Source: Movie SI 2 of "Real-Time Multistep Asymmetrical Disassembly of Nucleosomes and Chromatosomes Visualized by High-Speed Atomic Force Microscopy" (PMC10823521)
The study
The authors image single nucleosomes, subnucleosomal particles and chromatosomes (nucleosomes with linker histone H1) on bare mica in buffer, following the histone core and the DNA together over time.

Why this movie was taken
It is the main example of one nucleosome without H1. Recombinant human histones are assembled on a 447 bp DNA: the 601 positioning sequence with a 200 bp arm on its flexible side and a 100 bp arm on its rigid side. No cells and no fluorescence: colour is height above the mica (bar at right, 0, 2, 4, in nm; dark blue low, red high). The histone core is the tall, rounded object; DNA is the thin, low strands. DNA that is not on the surface may not be seen. Single panel, 2 frames per second, 99 frames (about 49 s if none were dropped); no clock or scale bar. Frames were filtered and drift-corrected; flat, featureless blue areas are probably padding from this.

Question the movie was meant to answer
Do the histone core and the two DNA arms of a single nucleosome change over time, and if so how and when?

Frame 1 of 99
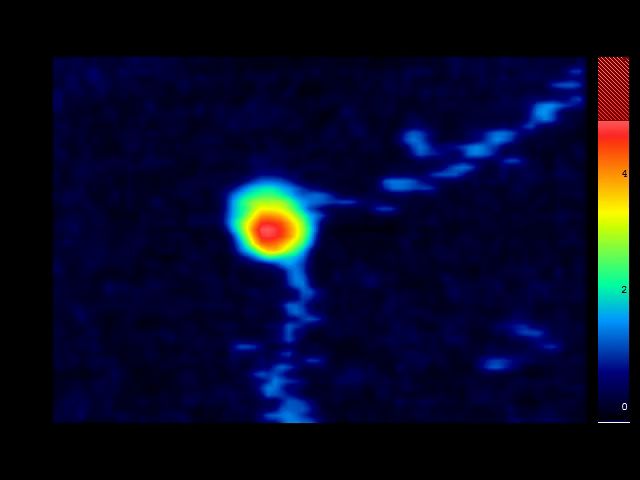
A single nucleosome lies on mica: 147 bp of DNA wraps about 1.7 left-handed turns around an octamer made of an H3-H4 tetramer and two H2A-H2B dimers. Many weak contacts hold the wrap, so in other work its ends spontaneously peel off and rebind ("breathing"), often more readily on one side of 601. Losing outer DNA exposes the dimers and can favour their release. Without H1 to bridge the entry and exit DNA, this movie tests whether the arms open, the core changes, and whether the two are linked.

At the start the particle looks assembled, with one compact core peaking near 5 nm and both arms attached. The arms leave from separate points on one side, roughly at right angles, which fits a largely wrapped nucleosome, although partial end unwrapping can't be excluded. The core is lopsided, with a lower shoulder of about 2–3 nm, perhaps from tilt, uneven wrapping or tip shape. The broken, jagged arms suggest DNA only loosely held by the surface and moving between scan lines. The arm running away from the core's upper side is probably the 200 bp flexible-side arm, because its visible path is longer, but the other leaves the field, so this is tentative.

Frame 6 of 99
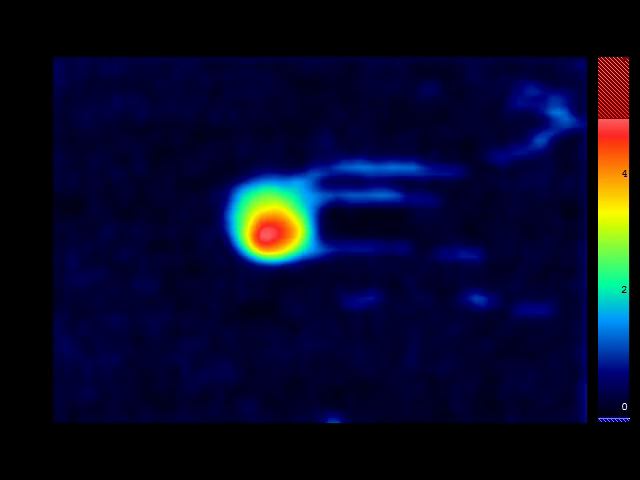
The histone core keeps its hold on the DNA while the arms move around it. For about 2 s the arms mostly keep their wide-open layout: the upper arm's exit drifts down the side of the core and back up, and the lower arm shifts and breaks up, even losing its visible link to the core just before the change. Then, within one frame (about 0.5 s), the lower arm's old path empties and three faint, straight DNA streaks run outward from the core, two from the upper arm's shoulder and one from beside the lower arm's exit.

Three streaks cannot be three arms, since this DNA has two ends; the upper pair is probably one moving arm caught twice between scan lines. The lowest streak is probably the lower arm, which has come loose from the mica and swung toward its partner, pivoting at its exit point or with a small change in end wrapping. Much of it could also be off the surface and unseen. The core still peaks near 5 nm and keeps its lower shoulder, so nothing indicates dimer loss or major unwrapping.

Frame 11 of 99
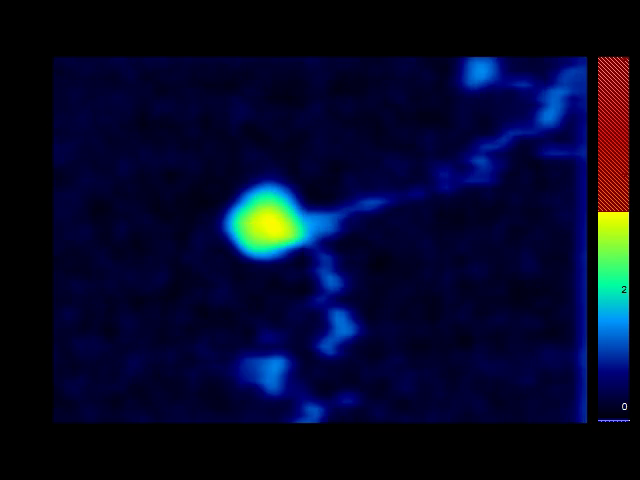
The nucleosome makes its first large change: its core falls from about 5 nm to 3.3–3.4 nm within one frame (about 0.5 s), while the DNA arms stay about 1 nm high, so a scaling change is unlikely. For the preceding 1.5 s the core held its height while the lower arm kept moving: it shrank to a stub, broke into spots, then ran outward from its own exit roughly parallel to the upper arm, and faded. In pulling experiments the less flexible side of 601 unwraps first (PMC9388122), so if this mobile, shorter-looking arm is the rigid-side one, its restlessness would fit loosening at that end.

Just before the drop, the core's outline bulges and the upper arm leaves from mid-side. After it, the high spot and shoulder are gone, and both arms emerge close together and are traceable again.

The core also loses about a fifth of its footprint and a third of its apparent volume compared with the first 5 s. A tilted particle settling flat should spread rather than shrink, so loss of material from the core is the better reading: an H2A-H2B dimer, outer DNA wrap, or both. In the study's movie of a purified hexasome, which lacks one dimer, the core stands mostly 3.4–3.9 nm high, close to this new height. No departing dimer is identifiable, however, and the arms leave the field, so unwrapped DNA can't be measured. Whether the height stays low will help decide.

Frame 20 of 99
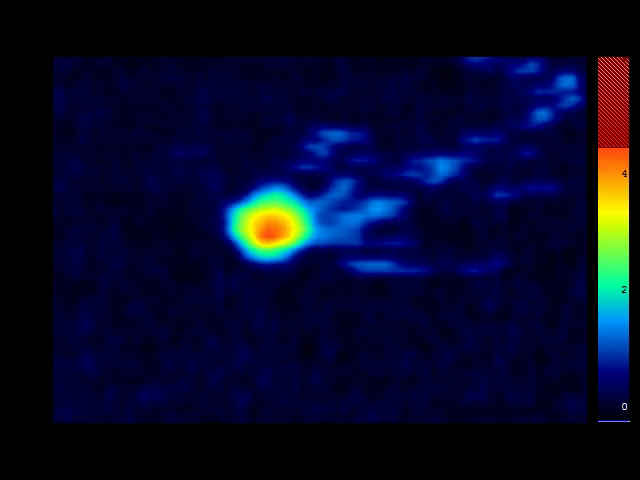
The nucleosome stays low for about 4 s (3.3–3.9 nm), then within about 0.5 s jumps to about 4.4 nm. The jump comes in a frame where several DNA strands fan from the core, so loose DNA passing over the histones, a brief tilt or momentary rewrapping are all possible. One tall frame is weak evidence for recovery, and it doesn't rule out that the earlier drop removed an H2A-H2B dimer.

The DNA rearranges before this. Both arms stay about as wide open as before until, over one frame roughly 2.5 s before the rise, the lower arm's path empties. A strand then leaves near its partner, is seen about 1 s before the rise as broken pieces slanting away from the core's underside, and then runs straight outward. The lower arm is therefore probably swinging between positions while only loosely held by mica. Streaks beyond the core's far side could be its loose end touching down briefly, although drifting material could look the same.

By the end, several short, broken strands fan from the core's outward face. Two mobile arms caught repeatedly could produce these, so arm crossing and rewrapping can't be resolved.

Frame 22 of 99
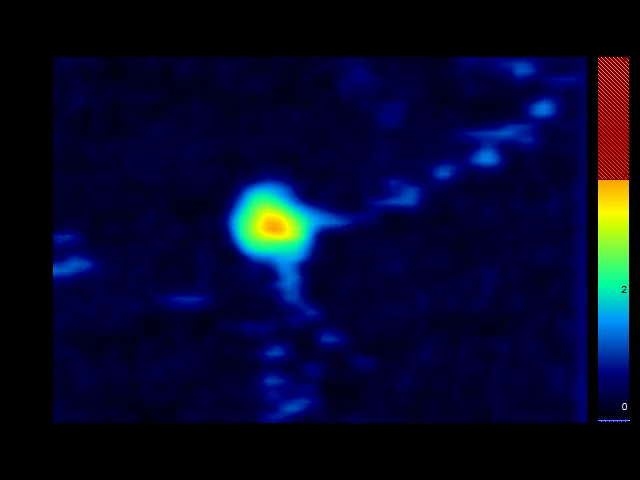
The nucleosome does not hold its regained height: the core falls from about 4.4 nm to roughly 3.6–3.7 nm within one frame (about 0.5 s), then sits near 3.9 nm. Its footprint stays smaller than at the start and its apparent volume is again about a third lower. The tall frame was therefore a flicker, best explained by loose DNA passing over the core or a brief tilt, and lasting loss of an H2A-H2B dimer, outer wrap or both remains the better account of the first drop.

The lower arm settles later than the core. It is still away from the underside when the height drops, with only short streaks on the core's outward face. In the next frame it is back, leaving the core's underside at nearly a right angle to the upper arm and continuing as broken spots. This arm had therefore probably been mobile and loosely held for about 3 s and has now re-adhered. The exits are clearly separate again, so the arms remain open, but the amount of wrapped DNA can't be measured.

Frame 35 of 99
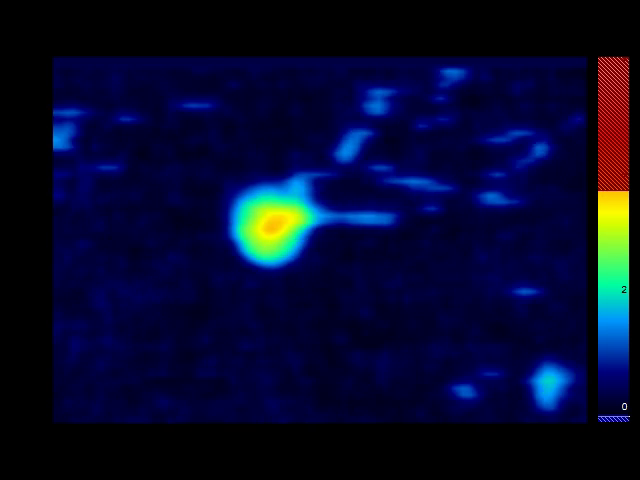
The nucleosome's DNA arms reorganise while its histone core stays low, so the two aren't tightly coupled here. The core peaks at about 3.5–3.9 nm throughout, with no return to 5 nm. It has now been low for about 12 s apart from one brief spike, with a footprint and apparent volume that have not recovered either. This favours a lasting loss of histones, outer DNA wrap or both over a mere change of seating. A hexasome, with one H2A-H2B dimer gone, is the likeliest form, because the purified hexasome in the same study has a core mostly 3.4–3.9 nm high; height alone can't prove it.

Within about 1 s the lower arm leaves the underside and doesn't settle there again. Short strands then leave close together on the upper arm's side, sometimes as two distinct stubs, so the arms have probably narrowed their angle. By the end the exits separate again: one turns up from the core's shoulder, the other runs straight outward. The particle may have pivoted on the mica, or mobile arms may have swapped places. Broken strands leave the arms' identities and any crossing unresolved.

A rounded spot, nearly 2 nm high, appears far from the core. It could be clumped DNA or a free histone dimer, but its origin isn't visible.

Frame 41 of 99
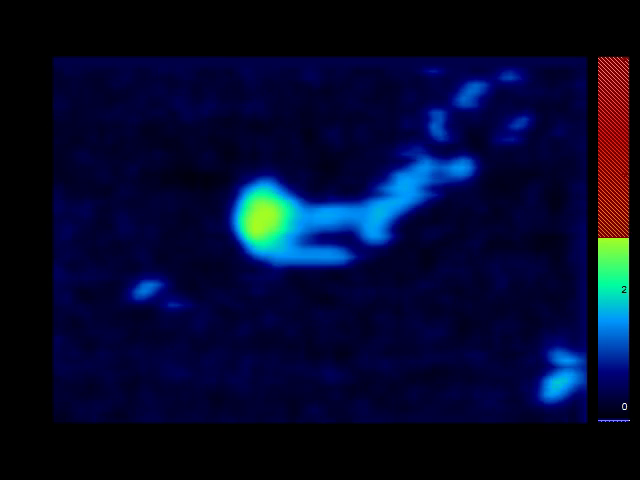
The nucleosome probably takes a second step of disassembly. The core holds at roughly 3.3–3.7 nm for about 2.5 s while both arms keep their open V, with the upper arm's link fading before the change. Then, within one frame (about 0.5 s), the core falls to about 2.9 nm and narrows. Settling flatter should not shrink the footprint, so loss of wrapped DNA, histones or both now fits better, though one frame can't show that it lasts.

The DNA changes in the same frame. The upper exit disappears, a strand emerges from the core's underside, and another runs outward as a thick, continuous, kinked path. This is probably newly unwrapped DNA, perhaps with the arms lying together or crossing. The thickening could include DNA-bound histones or a tip effect, but a blunter tip alone would widen the core too.

The distant spot persisted before this drop, so it can't be a dimer released now.

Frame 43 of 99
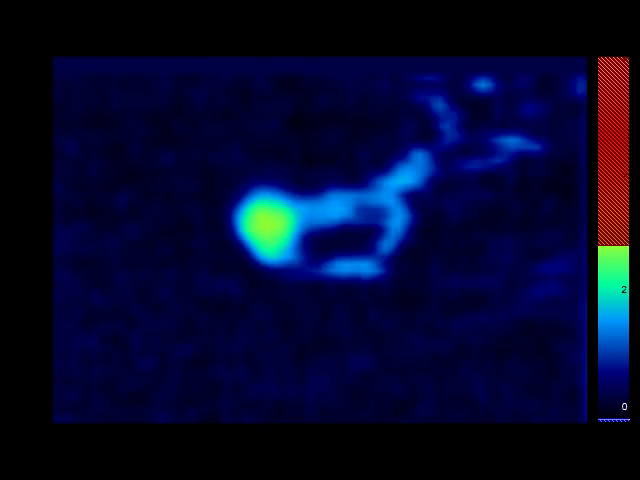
The nucleosome's two DNA arms now meet away from a core that stays low. The core holds at roughly 2.6–2.9 nm for three consecutive frames (about 1 s), so the last drop was not a one-frame dip, and lasting loss of DNA wrap, histones or both becomes more likely. This height is close to that of the study's purified tetrasome (about 2.3–2.7 nm), and its purified hexasome also falls from about 3.5 to 2.8 nm and opens a loop at the core. A tetrasome-like particle, with both H2A-H2B dimers lost or detached, is therefore the likeliest form, though no histone is seen leaving.

The arms leave opposite sides of the core's outward face and enclose an open loop. The lower arm runs outward, then bends up to join its partner, and two broken ends continue beyond the junction. That layout fits arms that cross or lie against each other, so the thick strand in my last note was probably two DNA segments meeting rather than bound histones. With the exits well apart at the core, the loop probably includes DNA that was once wrapped, though no length can be measured here.

The contact persists but isn't fixed: within about 0.5 s the loop changes shape and the lower arm partly breaks up, probably lifting off the mica. The distant spot shrinks to a sliver at the edge of the view, then is no longer seen, so it may have drifted out of the field rather than come off.

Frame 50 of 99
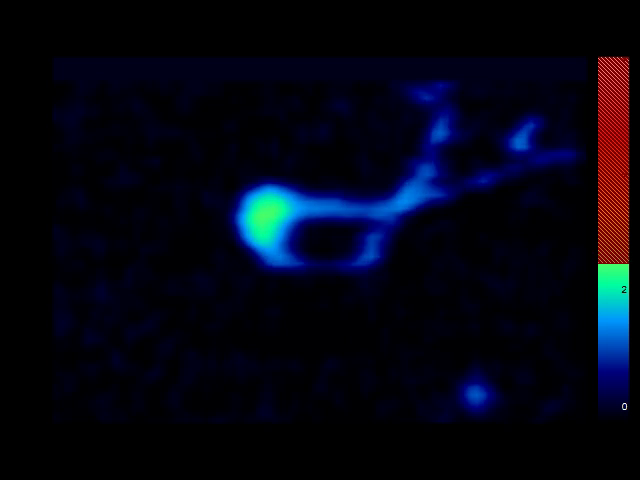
The remaining nucleosome settles into a stable open loop. For about 3.5 s both arms leave opposite sides of the core's outward face, meet at nearly the same place, then separate into two tails. Those tails, broken before, become traceable into the junction, and the junction is usually taller than either arm. This strengthens the case for one DNA duplex lying over the other, though which tail belongs to which arm, and whether they cross or only touch, is unresolved. The contact sits well away from the core and needs no H1; probably mica adhesion helps hold it. The lower arm still thins and refills, as loosely held DNA would.

The core stays near 2.6–2.8 nm, so its loss of height is lasting and no further disassembly is evident. The final dip to about 2.4 nm comes as the arms and background also darken, so probably reflects a height offset.

A low spot wanders far from the core, and a taller one appears once. Neither is seen leaving the core, so neither can be called a released dimer.

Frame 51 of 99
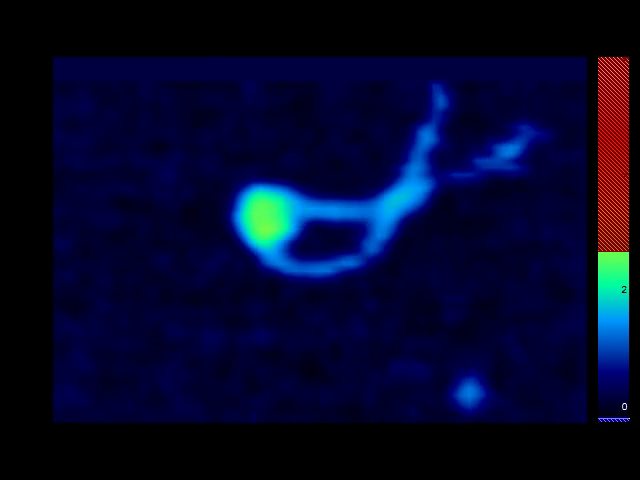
The remaining nucleosome keeps its open loop, and only the grip of its DNA on the mica changes. The lower arm, almost missing along its outer stretch 0.5 s ago, is now continuous from the core to the junction. It gains more height there than the background does, so that segment has probably settled back onto the surface. The two tails trade visibility: one now runs unbroken into the junction, while the other thins to a faint link, as expected for DNA loosely held at different points.

The junction stays in place and is still taller than either arm, consistent with one duplex lying over the other, though a crossing still can't be told from a side-by-side contact. The core reads about 2.6 nm again as the background also rises, which supports a height offset behind the last dip. Neither further unwrapping nor histone loss is evident, and the core isn't regaining its original height. The distant low spot barely moves.

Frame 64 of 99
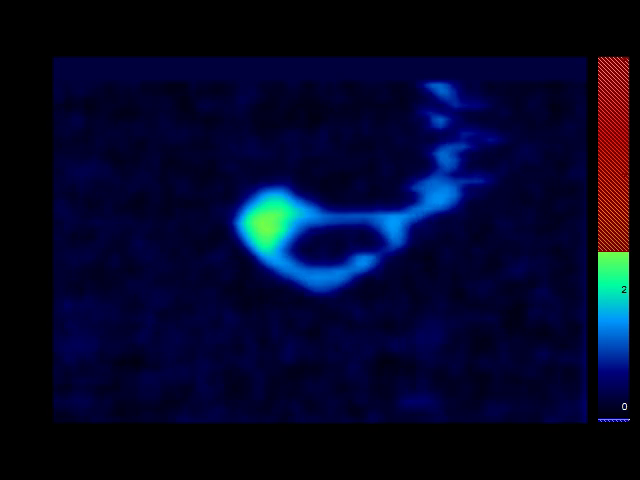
The remaining nucleosome keeps its open loop for another 6.5 s, while the DNA beyond the loop loses its hold on the mica. Early on, the upper arm thins to a thread and the lower arm breaks, yet both refill along nearly the same paths within about 1–2 s. They had probably lifted locally rather than detached from the core or rewrapped.

The outward tail then shortens to a spur and is reduced to faint streaks, and the other tail also breaks up, as expected for mobile ends caught between scan lines. In the last frame the junction no longer stands above the arms: it narrows, with a broader patch farther out. The arms may be shifting their contact outward along the DNA, but one frame can't separate that from a momentary lift-off.

The core moves between about 2.5 and 3.1 nm. It rises to about 3.1 nm about 2 s into this stretch, stays near 2.8–2.9 nm for roughly 2.5 s more, then drops back toward 2.6–2.9 nm. A short-lived gain of DNA contact, or loose DNA lying over the core, could cause this; it is far from the original 5 nm. Its final taper toward the lower arm could reflect shifting exit DNA or a small pivot, so further unwrapping or histone loss isn't established.

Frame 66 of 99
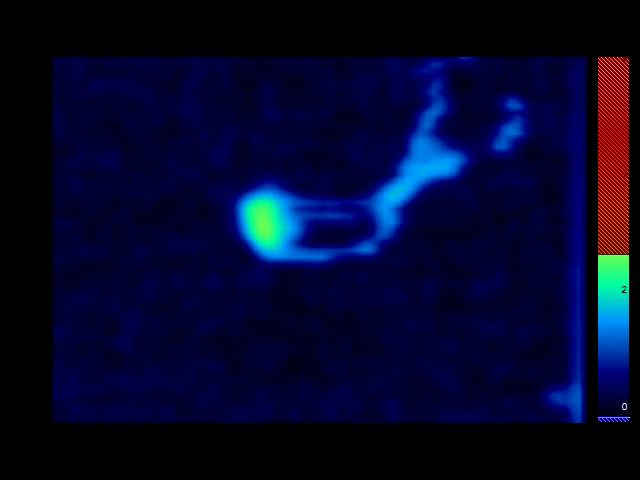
The two DNA arms of the remaining nucleosome stay together and now appear to share a longer stretch. The tails reappear and separate well beyond the loop's tip. Half a second later, the segment between loop and fork is thick, continuous and taller than either arm, about 1.5 nm in places. Two duplexes lying side by side or crossing at a shallow angle would fit; like-charged DNA would probably need mica and buffer cations to stay this close.

The loop also flattens as the lower arm shifts toward its partner. The upper arm thickens, then fades to two faint parallel streaks, probably one loosely held duplex caught at two positions. One tail stays traceable while the other breaks beyond a stub.

In the same half second the core narrows from round to elongated and its footprint shrinks by roughly a quarter, while its height stays near 2.6–2.8 nm. The DNA strands keep their usual width, so a sharper tip is unlikely. The core may have released more wrapped DNA or histones, or pivoted so that it shows a narrower face; one frame can't show that the change lasts.

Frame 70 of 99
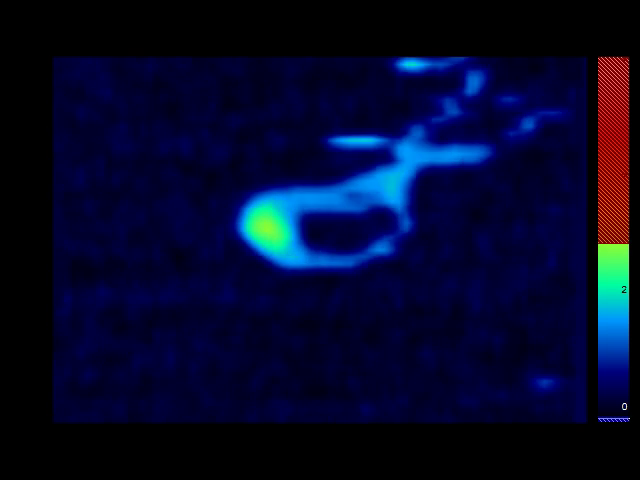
The remaining nucleosome keeps its open loop while its DNA goes on gripping and releasing the mica. Over about 2 s the upper arm recovers from faint streaks to a continuous strand, then broadens and shows a narrow slit near the junction. This probably means that one slack duplex was caught at two positions, not that extra DNA came off the core. The lower arm refills, breaks near its bend, then reconnects along nearly the same path within about 0.5 s, so it probably lifted locally.

The arms' shared stretch persists, but between loop and fork it now narrows to a slim neck, with its tallest point where the arms meet. That fits a crossing or close stacking at least as well as the long side-by-side contact I favoured last time. One tail breaks into spots while the other remains a stub. An isolated streak beside the fork could be a loose tail or passing material.

The core varies between about 2.6 and 2.8 nm, within its earlier fluctuation, so neither rewrapping nor further histone loss is evident.

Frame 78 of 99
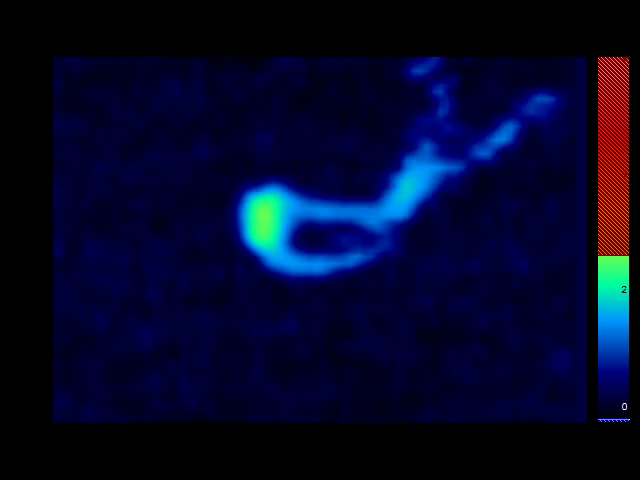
The remaining nucleosome keeps its looped layout for another 4 s, while the two DNA arms alternate between close and looser contact beyond the loop. Their shared stretch is thick and tall, slims to a neck, then thickens again, more than once, with a fork of two tails beyond it. My choice between a crossing and a side-by-side contact was therefore too static: the duplexes probably cross or touch, then settle alongside each other for varying lengths.

Both arms break inside the loop, and the upper one briefly loses its visible link to the junction. They refill within about 0.5–1 s along similar paths, fitting local lift-off from mica rather than rewrapping. By the end the loop is flatter because the lower arm lies nearer its partner, as it did briefly before.

The core stays at about 2.6–2.9 nm, but the narrower outline it took on about 6 s ago has not reversed: its footprint is still about a quarter smaller than in the loop's early seconds. That favours a lasting small loss of wrapped DNA or histones, or a stable turn onto a narrower face, and no recovery is evident. The distant spot fades without touching the core.

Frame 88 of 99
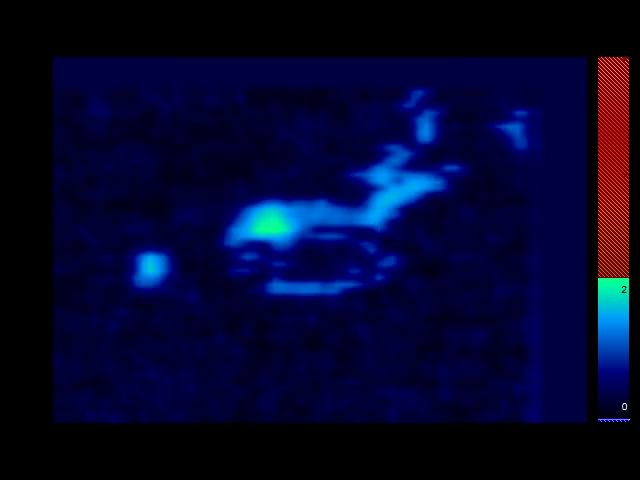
The nucleosome appears to take another step of disassembly. For about 4 s its core stays near 2.4–2.8 nm and the open loop persists, but both arms lose their steady hold. The lower arm bows away from its partner, breaks near the junction, and loses its visible link at the core. Half a second later it runs unbroken from core to fork while the upper arm's path to the junction is empty, with only streaks left at the core's upper side. Within the next 0.5 s the core falls from about 2.6 to 2.2 nm and loses much of its lower side, while the arms' shared stretch keeps its height, so a height offset is unlikely.

The upper arm is back by then, and the lower arm survives as a segment farther from the core plus scattered spots outlining a larger loop. The core has probably lost histones, released more DNA into the loop, or both, leaving that DNA barely held by mica.

A compact spot, roughly 1.7 nm high, appears beyond the core's far side with this change. It is the best candidate yet for released histones, but its departure isn't seen and earlier spots appeared without such a link. One frame can't show that the loss lasts.

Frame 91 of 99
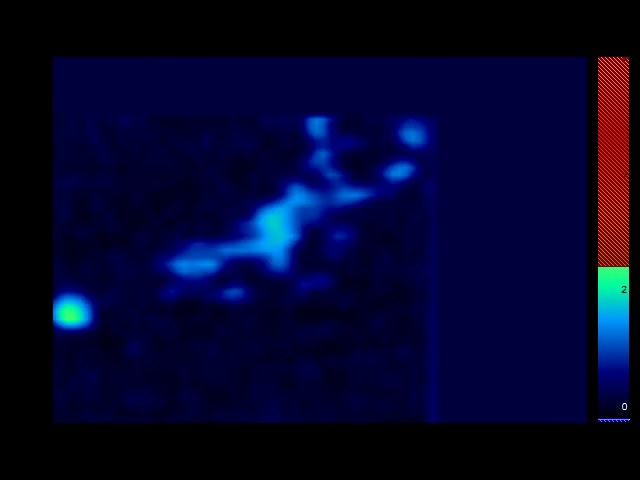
The nucleosome's core is not detected on the DNA here. For about 1 s the core stays near 2.2 nm, so the latest drop in height was not a one-frame dip. Within the next 0.5 s the peak vanishes, leaving only a low strand, roughly 1.3 nm high, at the core's end of the molecule. The DNA persists: both tails still fork away, and scattered spots remain along the loosely held loop. The whole molecule is re-centred, so the tallest part, about 1.7 nm, is probably the arms' old contact, nearly that high beforehand, rather than a displaced core; leftover histones there can't be excluded.

The detached spot first grows, then smears, and becomes round and about 2.4 nm tall as the core disappears. It may have gathered released histones, but no transfer is visible. It was already separate while the core remained, and its apparent volume is only about a quarter of what the core had 2 s earlier, so it can't simply be the whole departing core. The rest may be spread along the DNA or off the surface. One frame leaves brief detachment, loop DNA lifting the core off the mica, or missed detection as possible as true loss.

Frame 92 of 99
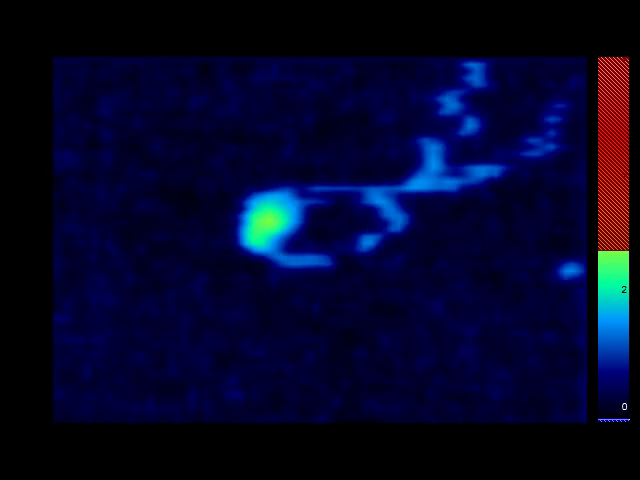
The nucleosome has a histone core at the DNA again. Within about 0.5 s a rounded core, about 2.6–2.7 nm high, sits at the base of the open loop, back near its height before the latest drop and with close to the same apparent volume. That drop was therefore not a lasting loss of histones.

The detached spot is gone from beyond the core's far side, although that area is in view. Histones may have come away from the DNA briefly, or been held to it by a segment lifted off the mica, and then rebound; in pulling experiments histones can also stay bound through unwrapping and let the particle re-form (PMC9388122). No transfer is seen, and the spot was too small to supply the whole core, so a core missed in one frame while unrelated material drifted off remains at least as likely.

The DNA keeps its layout: the lower arm leaves the core's underside and, with gaps, bends up to its partner, and two tails fork beyond. The upper arm is a straight thread along the scan direction, so it was probably caught only briefly while loose. A new low spot lies far from the core.

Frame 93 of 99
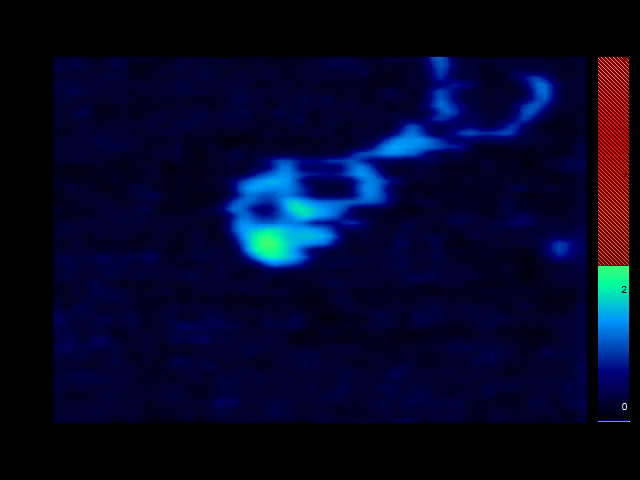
The nucleosome's recovered core doesn't stay compact: within about 0.5 s it opens into a ring-like structure. A tall rounded part, about 2.4 nm, sits at its lower end. A lower arc, close to DNA height, curves up from it around a small gap, and a second, smaller peak of roughly 2 nm lies where the lower arm's path now joins. DNA that was wrapped has probably spread off the histones, which may now sit in two groups along it, such as a dimer or tetramer separated from the rest.

The flat edge between the two peaks warns that the particle may have jumped between scan lines, so one moving core could have been caught twice. The recovery I described last time was therefore brief at best, and the histones appear only loosely held.

The larger loop is now smaller, and the arms' contact and forked tails persist, so the rearrangement is concentrated at the core. The distant low spot remains separate, so it did not supply the second peak.

